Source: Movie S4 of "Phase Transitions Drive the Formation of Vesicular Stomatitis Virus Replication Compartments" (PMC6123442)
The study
The authors film fluorescently tagged viral proteins in living cells and use fluorescence recovery after photobleaching (FRAP) to test how mobile proteins are inside the cytoplasmic inclusions where the virus makes its RNA.

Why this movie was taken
It is the comparison for FRAP of viral inclusions. The Vero cell filmed is transfected, not infected: it expresses G250, a GFP-tagged aggregation domain, which forms a perinuclear inclusion called an aggresome. The single grey channel is GFP fluorescence (brighter means more GFP). Confocal imaging, 60x objective, 37°C. The perinuclear inclusion is photobleached with a 488-nm laser after the first 3 frames, and 148 frames follow. The caption gives 28 frames per s, but does not make clear whether this is the recording or the playback rate. One panel; no clock or scale bar is visible in the frames supplied.

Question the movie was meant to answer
After part of the GFP signal is bleached, what happens over time to fluorescence in the perinuclear inclusion?

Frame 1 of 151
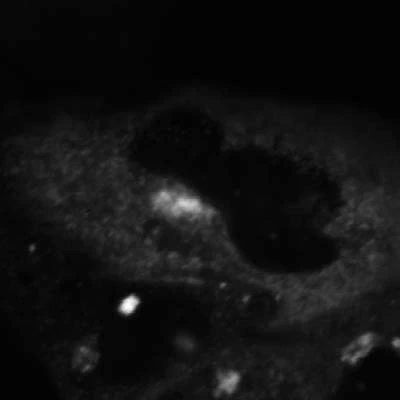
This Vero cell is gathering a misfolded GFP fusion, G250, into an aggresome beside its nucleus. In other work on GFP-250, small aggregates form throughout the cytoplasm, and dynein carries them along microtubules to the centrosome, where they pack together, often inside a cage of vimentin. The cell thereby confines protein that its chaperones and proteasomes have not cleared.

G250 is now divided between two pools: a dense, lumpy deposit against the indented side of the nucleus, and a dimmer, grainy pool throughout the cytoplasm. The deposit's uneven texture suggests clustered small aggregates rather than one smooth droplet, and its place in the nuclear hollow fits the centrosome, although neither centrosome nor microtubules are labelled. The large lobed dark area is most likely the nucleus, which largely excludes G250. Neighbouring cells hold their own compact deposits, one of them very bright.

No bleaching has happened yet, so this is the baseline. The laser will destroy GFP fluorescence in the perinuclear inclusion without removing the protein. Any later return of signal must then come mainly from unbleached G250 moving in, or mixing within the deposit if only part is bleached. Mobile molecules would refill it; tightly bound ones would leave it dark.

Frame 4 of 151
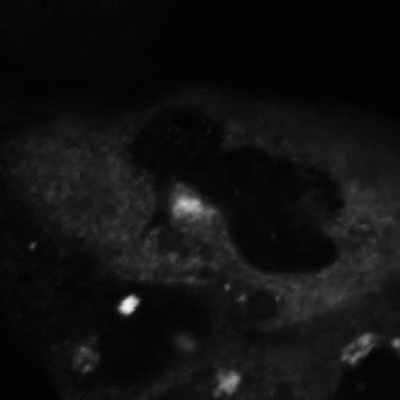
The laser has silenced GFP on the deposit's side away from the bulk of the nucleus, splitting the aggresome's G250 into a dark and a fluorescent population. The deposit held its shape and brightness through the three baseline frames, then this lobe dropped in a single step to about an eighth of its signal, while its other lobe and the neighbouring cells' deposits stayed bright. That abrupt, local loss fits bleaching, not disassembly: the dark G250 is presumably still packed in place.

The bleach is partial, so the dark lobe could refill from the surviving lobe beside it as well as from the cytoplasm. The border between the lobes is still sharp, so little G250 has mixed across it yet, as expected if the molecules are tightly bound, though one post-bleach frame cannot show this. The bleached band runs past the lobe at both ends, so cytoplasm on its flanks, toward the nucleus and away from it, also went dark. Those flanks offer a useful comparison: dispersed G250 should refill them sooner than aggregated G250 refills the deposit.

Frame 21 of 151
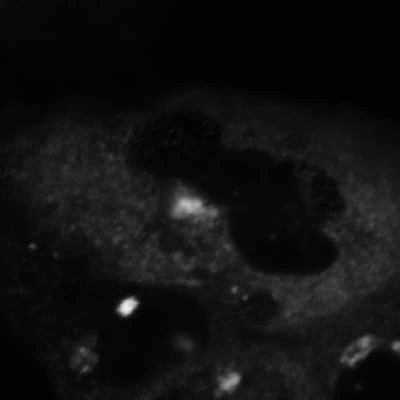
Dispersed G250 is starting to move back into the bleached cytoplasm, while the aggregated G250 stays where it is. The flank facing away from the nucleus has regained nearly half of the signal it lost, and the flank next to the nucleus only about an eighth, so the band can still be told apart from the grainy cytoplasm around it. Unbleached molecules or small aggregates are therefore mobile enough to mix in, but slowly, and perhaps with more hindrance in the narrow cytoplasm against the nucleus.

The bleached lobe has regained less than a tenth of what it lost and is still dimmer than ordinary cytoplasm. The surviving lobe keeps its outline and much the same brightness, with a clear edge where the bleach ended. If G250 moved freely within the deposit, the bright lobe should have spread into its dark neighbour and dimmed. The deposit probably holds its molecules in a tightly bound, solid-like mass; the lobe's faint return is no larger than the cytoplasm's own, so dispersed G250 in and around it could account for it.

Small puncta near the cell's lower border changed position and drew closer, along the rim of a round G250-poor body, perhaps a vacuole, so some aggregates still move even though the packed deposit does not.

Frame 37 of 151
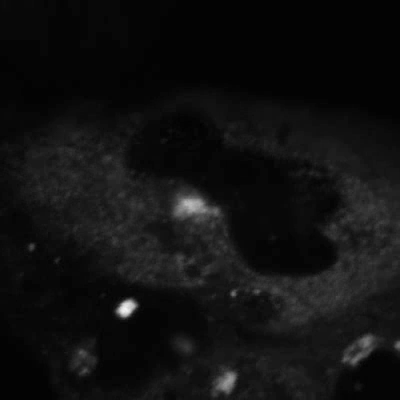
The aggresome is still not exchanging its G250 appreciably. The bleached lobe remains somewhat dimmer than the surrounding cytoplasm, at about four fifths of its signal, and has regained only about a tenth of its loss, while the surviving lobe keeps its shape, its brightness and a steep edge on the bleached side. That edge has softened only slightly, no more than the lobe's unbleached edge, so the softening fits focus or movement better than G250 spreading, and the case for tightly bound G250 strengthens. The faint signal over the bleached lobe probably comes from dispersed G250.

The cytoplasm outside it remains active. Its fine grain rearranges from frame to frame, and the bleached flanks have reached half to three quarters of the signal around them, so the dispersed pool is mixing but has not finished. Near the cell's lower border, small G250 puncta draw together, then appear apart again, without heading for the aggresome. They may be jostling or moving in and out of focus; nothing here shows dynein delivering them. Any delivery of fresh aggregates is too slow to rebuild the lobe over this interval.

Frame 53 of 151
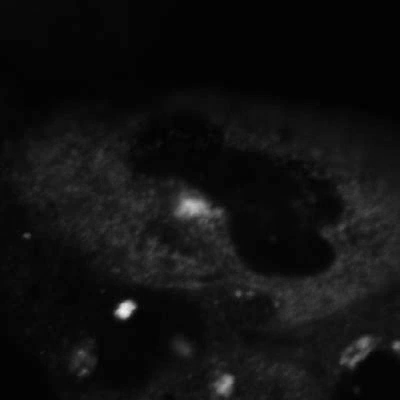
The aggresome still holds its G250 in place: the bleached lobe has gained no dense signal, and the surviving lobe keeps its lumpy form and roughly its brightness instead of spreading into its dark neighbour. Another stretch without measurable exchange argues against merely slow mixing and favours a largely immobile, cross-bound core, though the movie cannot say what holds the molecules together.

The surrounding cytoplasm is not frozen. Its G250 grain keeps reorganising, and a small, round G250-poor spot between the deposit and the cell's lower border loses its outline, probably an organelle or vacuole that excludes G250 shifting or leaving focus. Puncta near that border resolve as a short row of three, then as a close pair; they again jostle locally, with no run toward the aggresome. The contrast therefore lies in how G250 is packed: the cell keeps moving material around a deposit whose own molecules do not visibly rearrange.

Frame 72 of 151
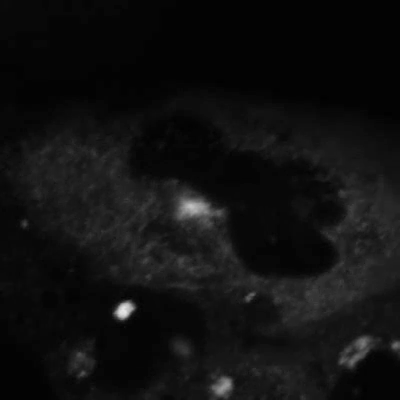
The aggresome still keeps its fluorescent and bleached G250 apart. No dense signal has returned to the bleached lobe, and the surviving lobe stays lumpy, anchored in the nuclear hollow and about as bright as before. Its outline looks slightly softer, but without any filling beside it this more likely reflects a small focus change than G250 spreading. Roughly halfway through the movie, most of the deposit's G250 thus behaves as immobile.

The dispersed pool keeps rearranging. Beside the deposit its grain increasingly shows fine diagonal streaks, perhaps because G250 lies along or between cytoskeletal fibres or membranes, none of them labelled. Near the cell's lower border, two puncta close up and stay together as a short rod, so they may have stuck to each other, though their earlier separations advise caution. On the far side of the nucleus, a rounded G250-poor area becomes more distinct, possibly a nuclear lobe or a vacuole entering focus.

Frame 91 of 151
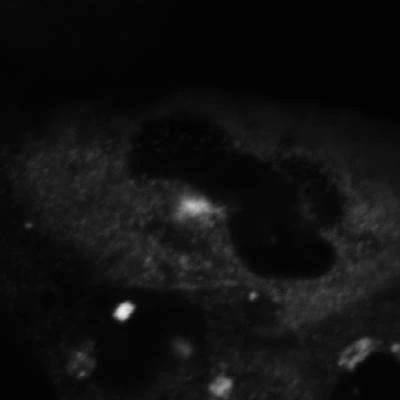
The aggresome still keeps its G250 locked in place. The bleached lobe remains no brighter than the cytoplasm around it, while the surviving lobe sits in the nuclear hollow with its brightness and outline little changed. The slight softening noted earlier has not progressed into spreading, which fits a focus change better than G250 loosening from the mass.

Dispersed G250 keeps rearranging. The diagonal streaks beside the deposit have given way to coarser grain with small bright specks below the bleached lobe, so they were not a lasting alignment along fibres. These specks could be small aggregates, but none is seen joining the deposit.

Near the cell's lower border, the short rod turns more upright and shortens to a compact dot without separating again. This strengthens the idea that the two puncta stuck together, although a rod tilting end-on would look similar. Across the nucleus, faint G250 signal now partly separates the G250-poor area from the main nuclear body, perhaps cytoplasm in a nuclear fold or beside a vacuole.

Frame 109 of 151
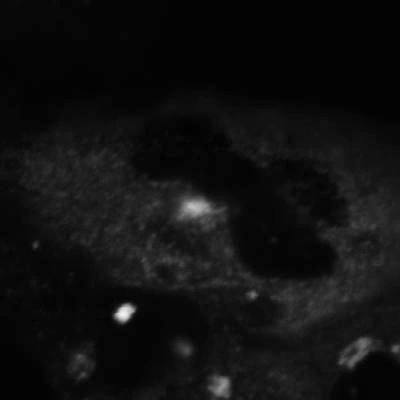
The aggresome still does not exchange its G250 appreciably. The bleached lobe stays at cytoplasmic level and the surviving lobe keeps its place, brightness and clear edge, so more than 100 frames after the bleach the deposit still behaves as an immobile mass. A small bright G250 speck has become distinct in the cytoplasm at the outer margin of the bleached lobe and holds its place there. It could be a small aggregate settling against the deposit, or grain coming into focus; it does not rebuild the lobe.

A small G250 punctum at the cell's far margin, away from the nucleus, drifts, makes one abrupt jump, then stays put. Such stop-and-go motion could be a brief motor-driven run along a microtubule or release from a tether. The jump runs along the margin, returning it to about where it began the movie, and brings it hardly closer to the deposit, so it is not evidence of delivery, and the punctum may even belong to a neighbouring cell.

Below the bleached lobe, the bright specks give way to grain outlining a round G250-poor spot, probably a vacuole or organelle that excludes the protein. The merged dot near the lower border stays single, supporting sticking. Across the nucleus, the separating G250 signal has lengthened into a slanting band, so the smooth-edged nucleus now stands more clearly apart from a grainy G250-poor region beside it, perhaps a group of vacuoles or another nuclear lobe partly out of the plane.

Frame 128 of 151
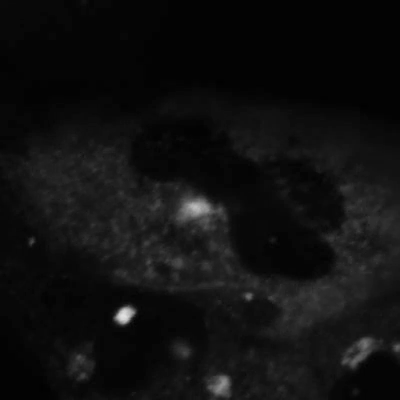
The aggresome still keeps its bleached and fluorescent G250 apart. The surviving lobe stays in the nuclear hollow at much the same brightness, and no dense signal rebuilds beside it. The bleached lobe is level with the grainy cytoplasm around it, having regained only about an eighth of what it lost, so dispersed G250 in and around the dark mass is enough to explain its faint signal. The darker patch beneath the deposit is a G250-poor region that was already there before the bleach, not the bleached lobe.

Below that patch, grain along the round G250-poor spot gradually resolves into a few rounder specks, the clearest right beside the spot, which itself persists. Small aggregates may be gathering around an organelle, or entering focus. The separate bright speck at the outer margin of the bleached lobe remains parked there without merging visibly into the surviving deposit.

The dot near the lower border stays single, which continues to support sticking. The punctum at the far margin creeps slightly farther away from the aggresome, further evidence against its delivery there.

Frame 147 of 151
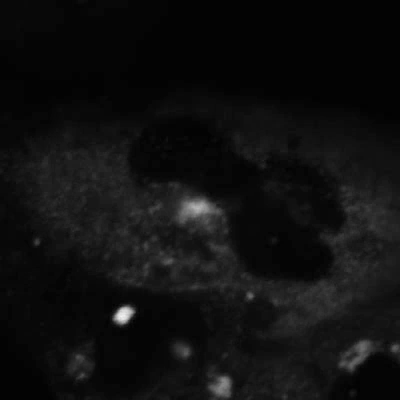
The aggresome, four frames before the movie closes, remains as the laser left it: the cell has neither replaced nor remixed most of the G250 in its bleached lobe. That lobe has risen only to the level of ordinary cytoplasm, about a seventh of what it lost. The surviving lobe stays lumpy in the nuclear hollow; its slight loss of brightness is no larger than the cytoplasm's own decline, so it fits imaging bleaching or focus drift better than exchange. Most of this G250 therefore behaves as immobile over the filmed period. Dispersed G250 differs: the bleached cytoplasm on the flank away from the nucleus has by now refilled completely, though the flank against the nucleus has regained only about half.

Dispersed G250 still shifts among the specks around the persistent G250-poor spot, and the bright speck at the outer margin of the bleached lobe still has not moved. Near the lower border, a fainter punctum shows beside the merged dot and fades, but the dot itself never splits. The far-margin punctum has reversed, moving slightly toward the aggresome, so its earlier retreat now looks like undirected wandering.

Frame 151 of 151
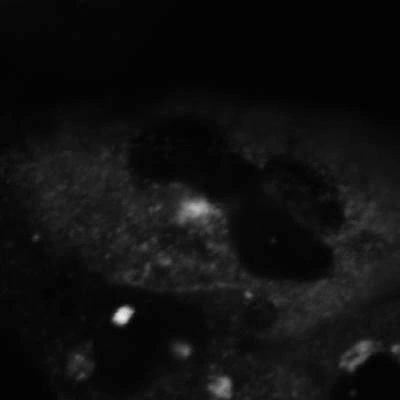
The aggresome ends the movie without rebuilding: its bleached lobe holds only a faint, cytoplasm-like signal, having regained about 15% of its loss, and the surviving lobe still sits in the nuclear hollow at nearly unchanged brightness. Most of the deposit's G250 therefore exchanges neither with its bright neighbour nor with the cytoplasm over the filmed period, as expected of a solid-like aggregate. In other cells, α-synuclein aggregates likewise regained only about 16%, whereas the free protein recovered fully (PMC3152574). Since the frame interval is uncertain, slower turnover remains possible. The gradual refilling of the bleached cytoplasm shows that G250 can move in this cell, so packing in the deposit is what probably holds it. A viral inclusion with mobile, liquid-like contents should instead refill, and the one in the companion movie (Movie S3) largely does within 45 frames.

The cytoplasm keeps shifting in these last frames. Near the lower border, grain beside the G250-poor spot lines up into a short streak, while the spot itself becomes less distinct, consistent with small aggregates moving around an organelle or a change of focus. The far-margin punctum stays close to its last position, and no punctum is seen entering the deposit.

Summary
This Vero cell keeps G250 in two states: a dispersed, mobile pool in the cytoplasm and a dense aggresome in the hollow of the nucleus. In other cells, dynein gathers such aggregates at the centrosome; neither was labelled here, and no punctum was seen entering the deposit, although a small speck sat at its bleached margin from about frame 97 on.

The aggresome was intact in frames 1–3. By frame 4 the laser had silenced GFP in one lobe and in the cytoplasm flanking it. Dispersed G250 refilled those flanks gradually: by frame 21 they had regained about 45% (away from the nucleus) and 15% (beside it) of their loss, and by the end about 100% and 45%. The lobe regained about 8% by frame 21 and 15% by the end, which only brought it to cytoplasmic level. The surviving lobe stayed lumpy and bright without spreading into its neighbour, while cytoplasmic grain and puncta kept moving.

Tight packing therefore probably holds the G250. If 28 frames per s were the recording rate, recovery was followed for only about 5 s. The nuclear outline and puncta change enough to make a longer recording likely, but that is a guess.

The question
After bleaching, dense fluorescence did not return to the bleached part of the perinuclear inclusion. Compare the two-lobed deposit in frame 1 with the single bright lobe in frames 37, 72, 128 and 151. The faint signal over the bleached site levels off near that of the cytoplasm, so dispersed G250 can account for it. The dark patch beneath the deposit was there before the bleach. The refilling flanks show that G250 elsewhere can move, and in the companion movie of a viral inclusion (Movie S3) the bleached half regained between a third and two thirds of its loss in 45 frames, against about a tenth here.

The movie answers the question clearly for the period filmed: most aggresome G250 is immobile. It answers only partly for longer times, because the interval is uncertain and this is one cell with slight drift and some softening of focus.

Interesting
1. Two G250 puncta near the cell's lower border approach, form a rod (frame 72), then stay a single dot (frames 91–151). At frame 91 the dot carries about as much GFP as the two together at frame 53, as expected if they stuck. Both lie on the rim of a round G250-poor body, so they may instead be held side by side on one organelle. Confidence is moderate. Two-colour G250 in fast z-stacks with a membrane marker would test it.

2. Cytoplasmic grain near the aggresome becomes coarser, with rounder specks by frames 128 and 151. The contrast of the coarse grain rises by about a quarter from frames 31–40 to 141–150 there, but hardly changes elsewhere in the cell. Dispersed G250 may be clustering, perhaps around organelles. Confidence is low to moderate because local focus may have changed. Z-stacks with organelle and microtubule markers, with and without nocodazole, and unbleached control cells would help.

3. One neighbouring cell's deposit keeps a dim centre inside a brighter rim (frames 1–151), unlike the compact deposits nearby. G250 may pack around an excluded structure, such as a vesicle or centrosome, or deposits may differ in maturity. The shape is fairly certain, its cause is not. Three-dimensional imaging with centrosome, vimentin and membrane markers could distinguish these, and FRAP could test whether packing differs.

